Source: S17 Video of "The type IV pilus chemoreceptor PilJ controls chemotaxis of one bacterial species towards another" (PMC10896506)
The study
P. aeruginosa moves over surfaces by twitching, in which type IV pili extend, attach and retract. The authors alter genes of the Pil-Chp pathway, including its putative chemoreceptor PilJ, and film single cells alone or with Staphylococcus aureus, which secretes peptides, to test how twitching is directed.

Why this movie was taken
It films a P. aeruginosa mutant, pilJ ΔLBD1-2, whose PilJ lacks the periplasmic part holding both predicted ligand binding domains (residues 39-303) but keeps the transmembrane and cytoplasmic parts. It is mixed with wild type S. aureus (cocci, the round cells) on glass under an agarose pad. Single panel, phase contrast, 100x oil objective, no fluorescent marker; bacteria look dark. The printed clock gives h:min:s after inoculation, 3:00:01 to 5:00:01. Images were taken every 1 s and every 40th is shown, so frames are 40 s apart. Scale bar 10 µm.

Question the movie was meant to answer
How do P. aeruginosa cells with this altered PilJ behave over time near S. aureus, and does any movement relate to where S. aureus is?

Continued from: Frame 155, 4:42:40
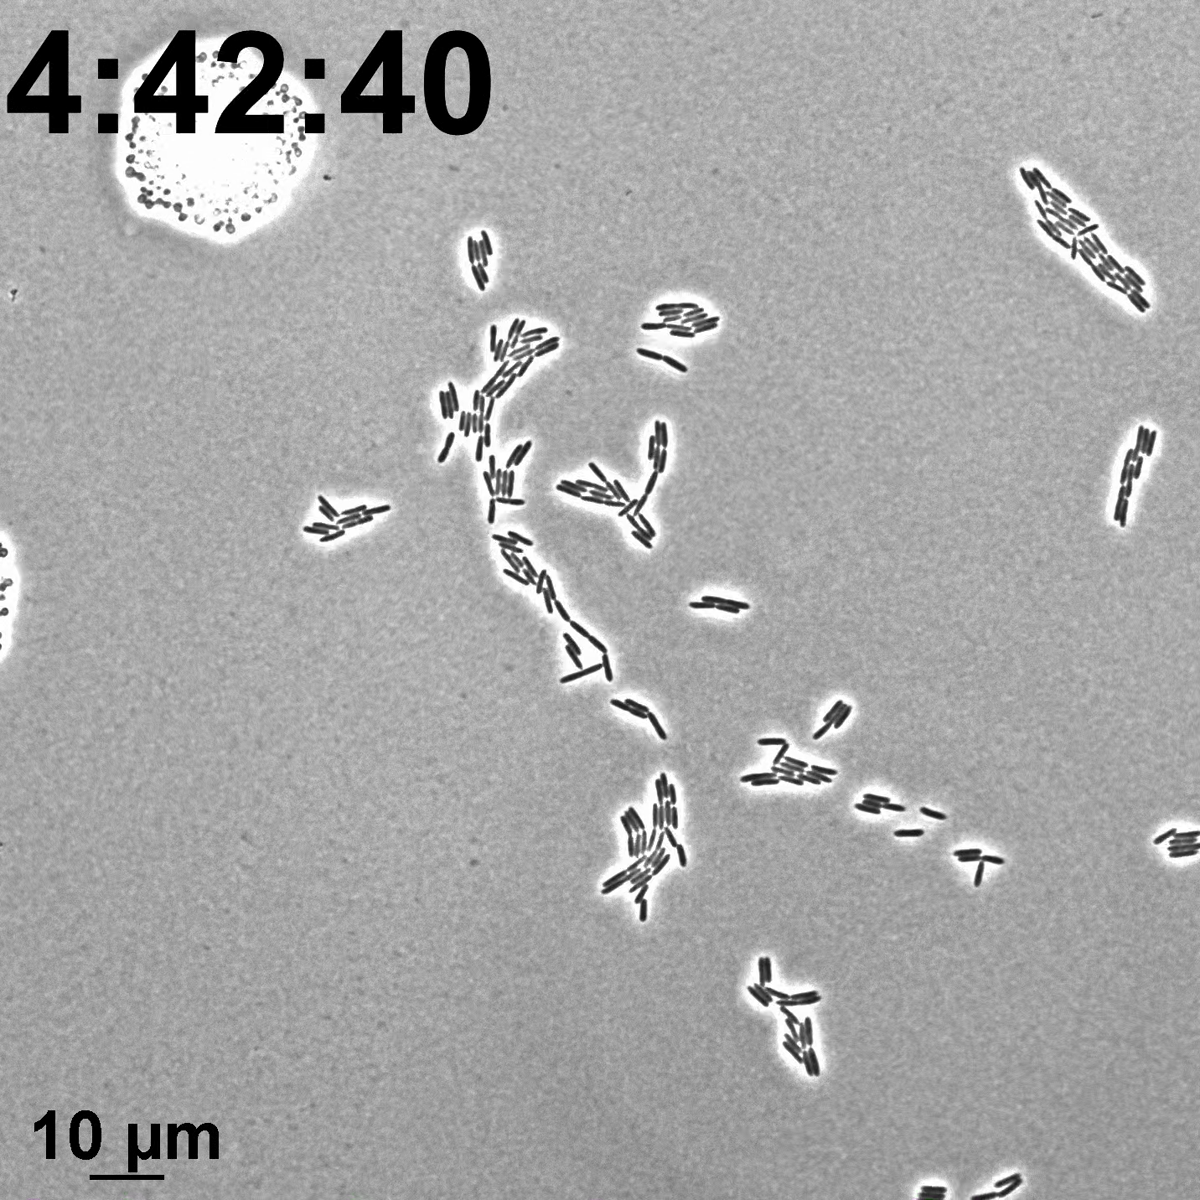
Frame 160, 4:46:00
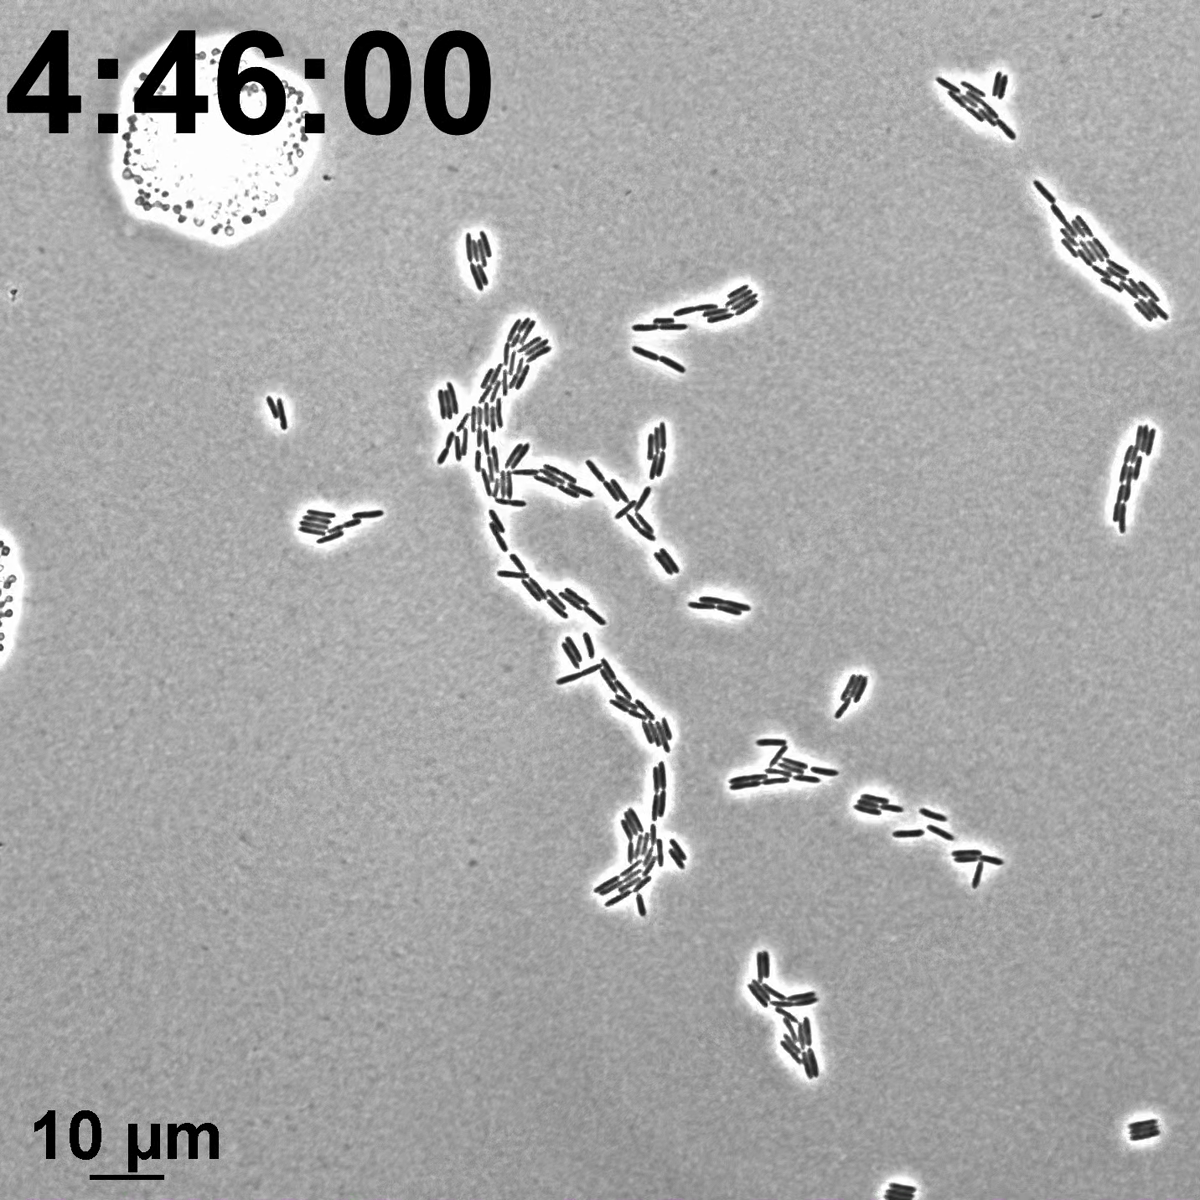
The mutant twitches in every direction at once, including its most direct run yet toward *S. aureus*. A pair breaks from the splayed packet by 4:44:00 and heads roughly at the main colony at up to about 0.1 µm/s. It covers some 14 µm, then stalls by 4:45:20 over 20 µm short. This is a hint of attraction, but the run stops despite the shrinking distance, and the pair's former neighbours stay put. The run also brings the pair no closer to the edge colony, weakening the last interval's hint.

Elsewhere rods mostly move toward one another. Rods from the V-shaped group bridge to the comb-like group by 4:45:20 while a pair shifts out the opposite end, and rear-cluster rods stream up the column toward the chain. Meanwhile the group beside the resting pair strings out away from the cocci, a packet at the far field edge travels about 20 µm farther off, and the large outlying raft stretches and splits. Opposing pilus pulls and neighbour contact still explain most of this; the tip packet has not advanced.

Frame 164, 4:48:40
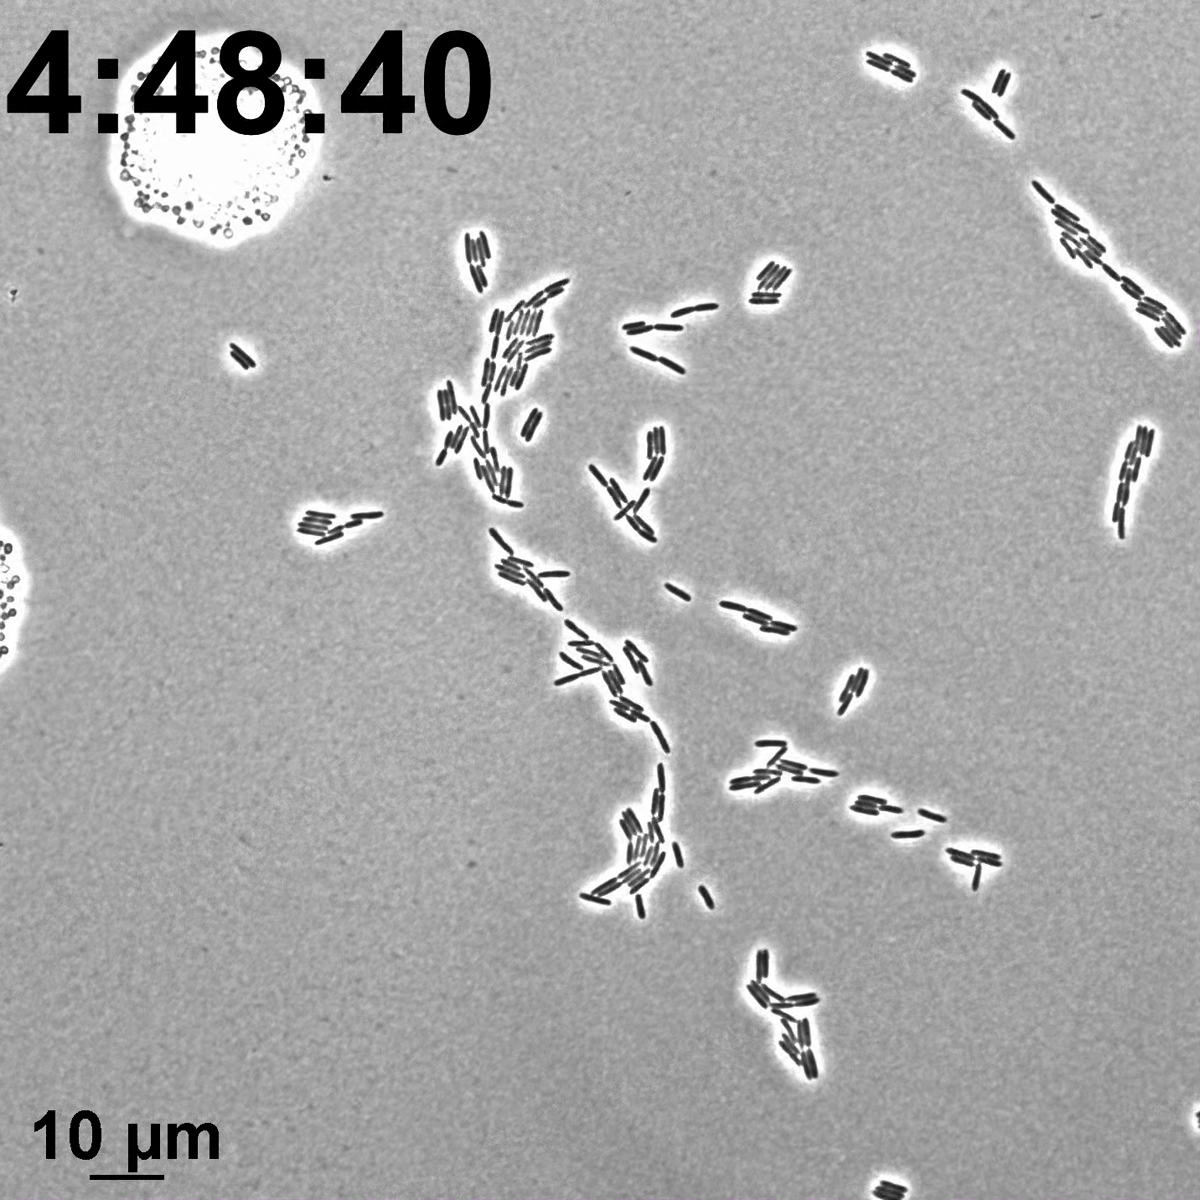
The mutant pair that had stalled restarts, giving the strongest hint yet of attraction. It twitches about 9 µm, faster after 4:47:20 (up to roughly 0.09 µm/s), and narrows its gap to the main *S. aureus* colony from roughly 23 to 15 µm. My last note gave its stop as evidence against attraction, but that stop was only a pause. Even so, its path bends toward the colony's flank, so a straight, persistent run could also explain it.

Its sisters disagree. The bridge lets go of the V-shaped group by 4:46:40 and withdraws into the comb-like group, whose rods shift toward the far end and extend it several micrometres across the colony's direction, leaving a pair behind. Other packets and a lone rod leaving the rear cluster move away. At the far outlying rafts, one front detaches and gains about 9 µm toward the colony's side while the neighbouring raft stretches the opposite way. The closest tip packet still has not advanced, so proximity alone does not draw rods in.

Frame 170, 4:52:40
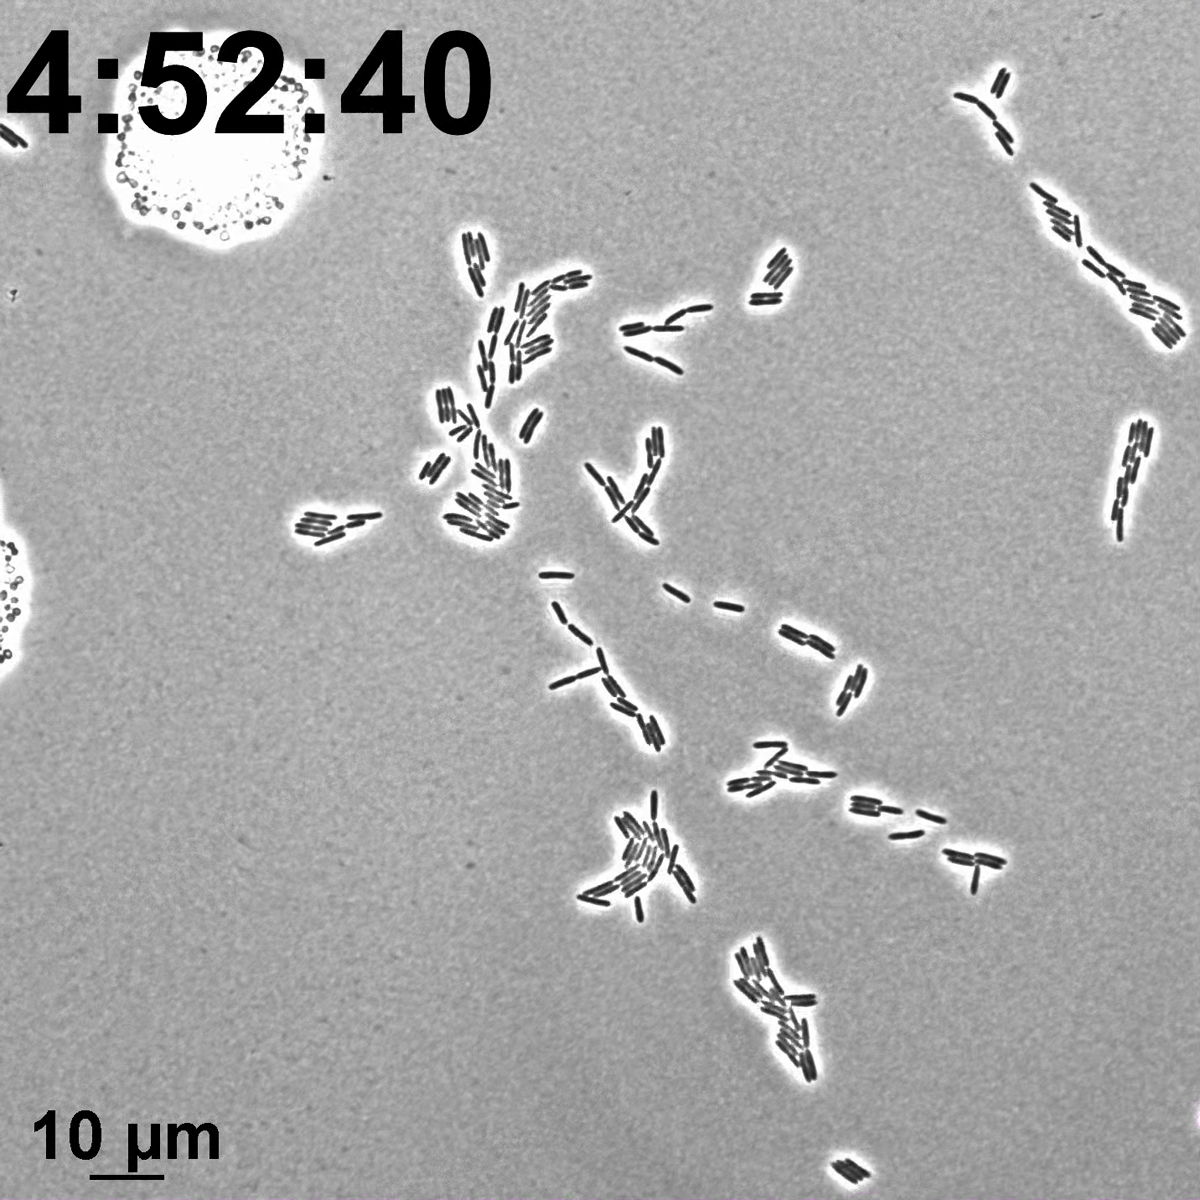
The mutant pair that looked most attracted to *S. aureus* twitches straight past it, so the last note's strongest hint now looks like a persistent run. The pair accelerates to roughly 0.25 µm/s by 4:50:40, the fastest movement I have noted, perhaps because two rods drag few neighbours. It comes within about 7 µm of the main colony, skirts its flank without turning in, and slows at the field edge as its gap widens to about 14 µm. Any peptide cue should have been strong at that distance, though signal strength is unseen and this is one pair.

The small front freed from the far outlying rafts also keeps running, at roughly 0.2 µm/s. It closes part of its gap to the colony but heads past it, and leaves the field by 4:51:20, so where it ends is unknown.

Other rods again split both ways. The column's leading packet draws in and fuses with the chain near the cocci by 4:52:00, leaving single rods behind. Rods lower in the column stream into the rear cluster by 4:50:00. A packet then emerges from the cluster's far side and joins the outlying group by 4:52:40, moving away from the main colony. These exchanges mostly end at neighbours, again favouring contact, while the tip packet stays put.

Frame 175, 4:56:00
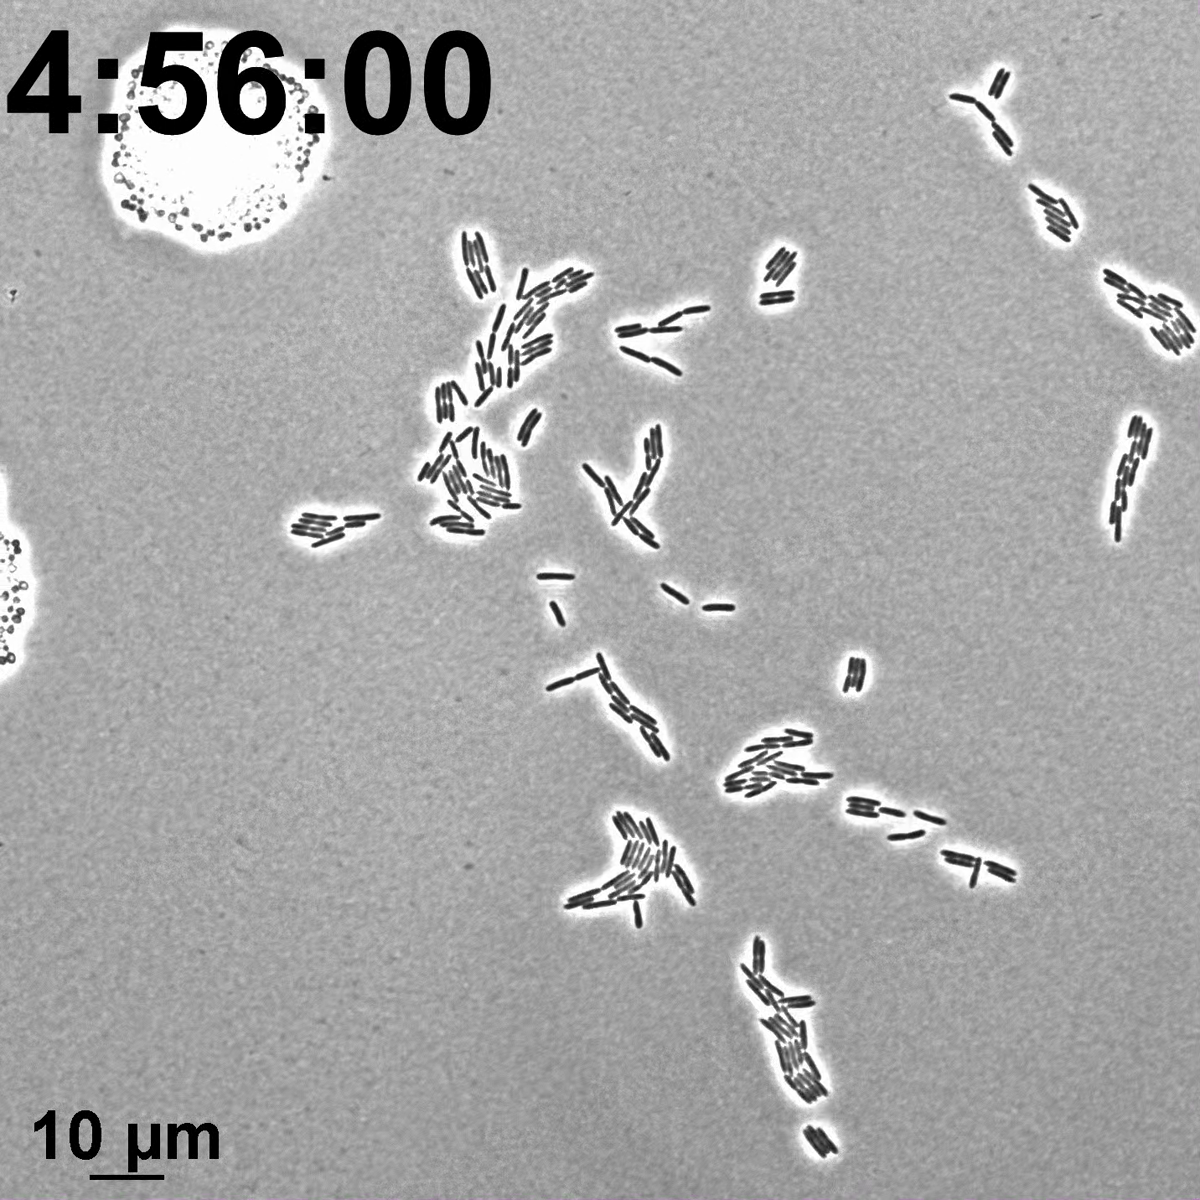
The mutant again uses its pili to exchange rods between neighbours, and still shows no shared bias toward *S. aureus*. The packet trailing the outlying group joins the waiting rods by 4:54:00, after moving at roughly 0.1 µm/s. These link to the outlying group as a column by 4:54:40, and most are drawn into it by 4:56:00, leaving a few rods behind. The path bends sharply at contact and ends slightly farther from the main colony.

At the lower edge of the field, a large raft shifts a few micrometres outward while a small packet moves about 6 µm back toward it. They close on each other from opposite directions, which fits neighbour contact or a shared track better than a gradient. The most distant raft breaks its link by 4:53:20 and bunches up farther away.

The fast pair leaves the field by 4:54:00 without turning back. Near the cocci, rods fill gaps within the chain and its rear raft splays, but the tip packet does not advance.

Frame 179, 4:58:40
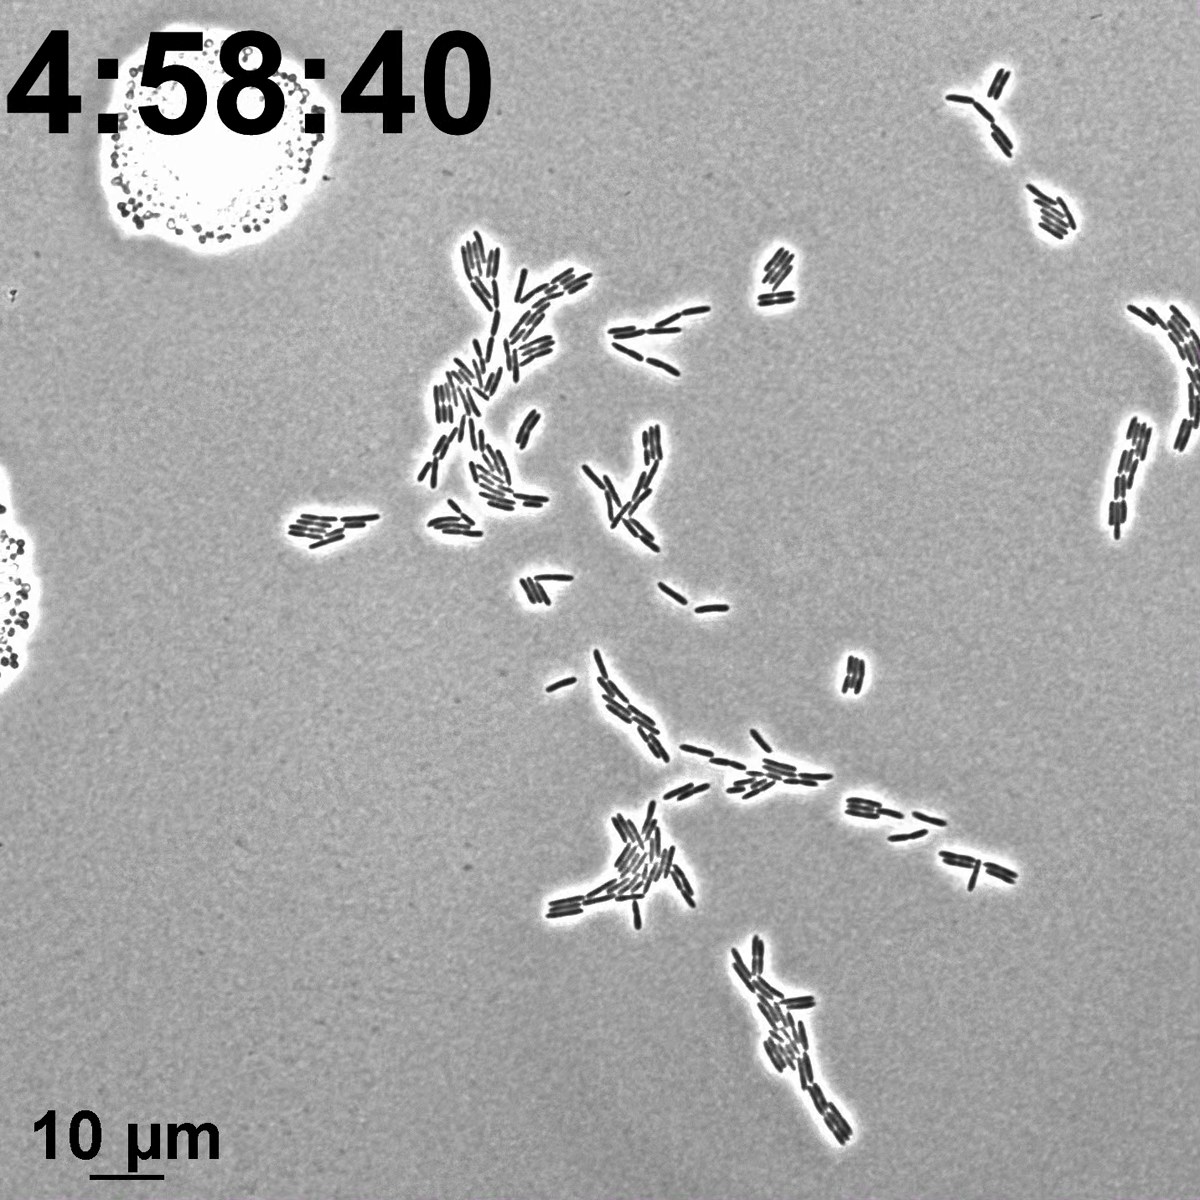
The mutant's pili carry several rods toward *S. aureus* in this interval, but the movement mostly fills gaps between neighbours. In the chain nearest the cocci, rods from the rear raft shift forward into the middle, and by 4:58:00 a thin link reaches the tip packet. The packet gains rods at its back while its leading edge stays put, so this is recruitment rather than approach.

Farther back, the outlying group reaches the column by 4:57:20. The column then stretches, and a pair at its head breaks off and twitches about 9 µm roughly toward the main colony between 4:58:00 and 4:58:40, at over 0.2 µm/s. It appears to pick up a stray rod that was already waiting there, and all three stop beside a lone rod. Contact followed by departure again suggests mechanical redirection, although attraction would give the same heading. Other outlying rods nearly bridge to the rear cluster.

Sisters elsewhere go the opposite way: the most distant raft curves along the field edge, its front advancing roughly 14 µm, and the lower raft draws out to join the small packet beyond it. There is still no shared bias.

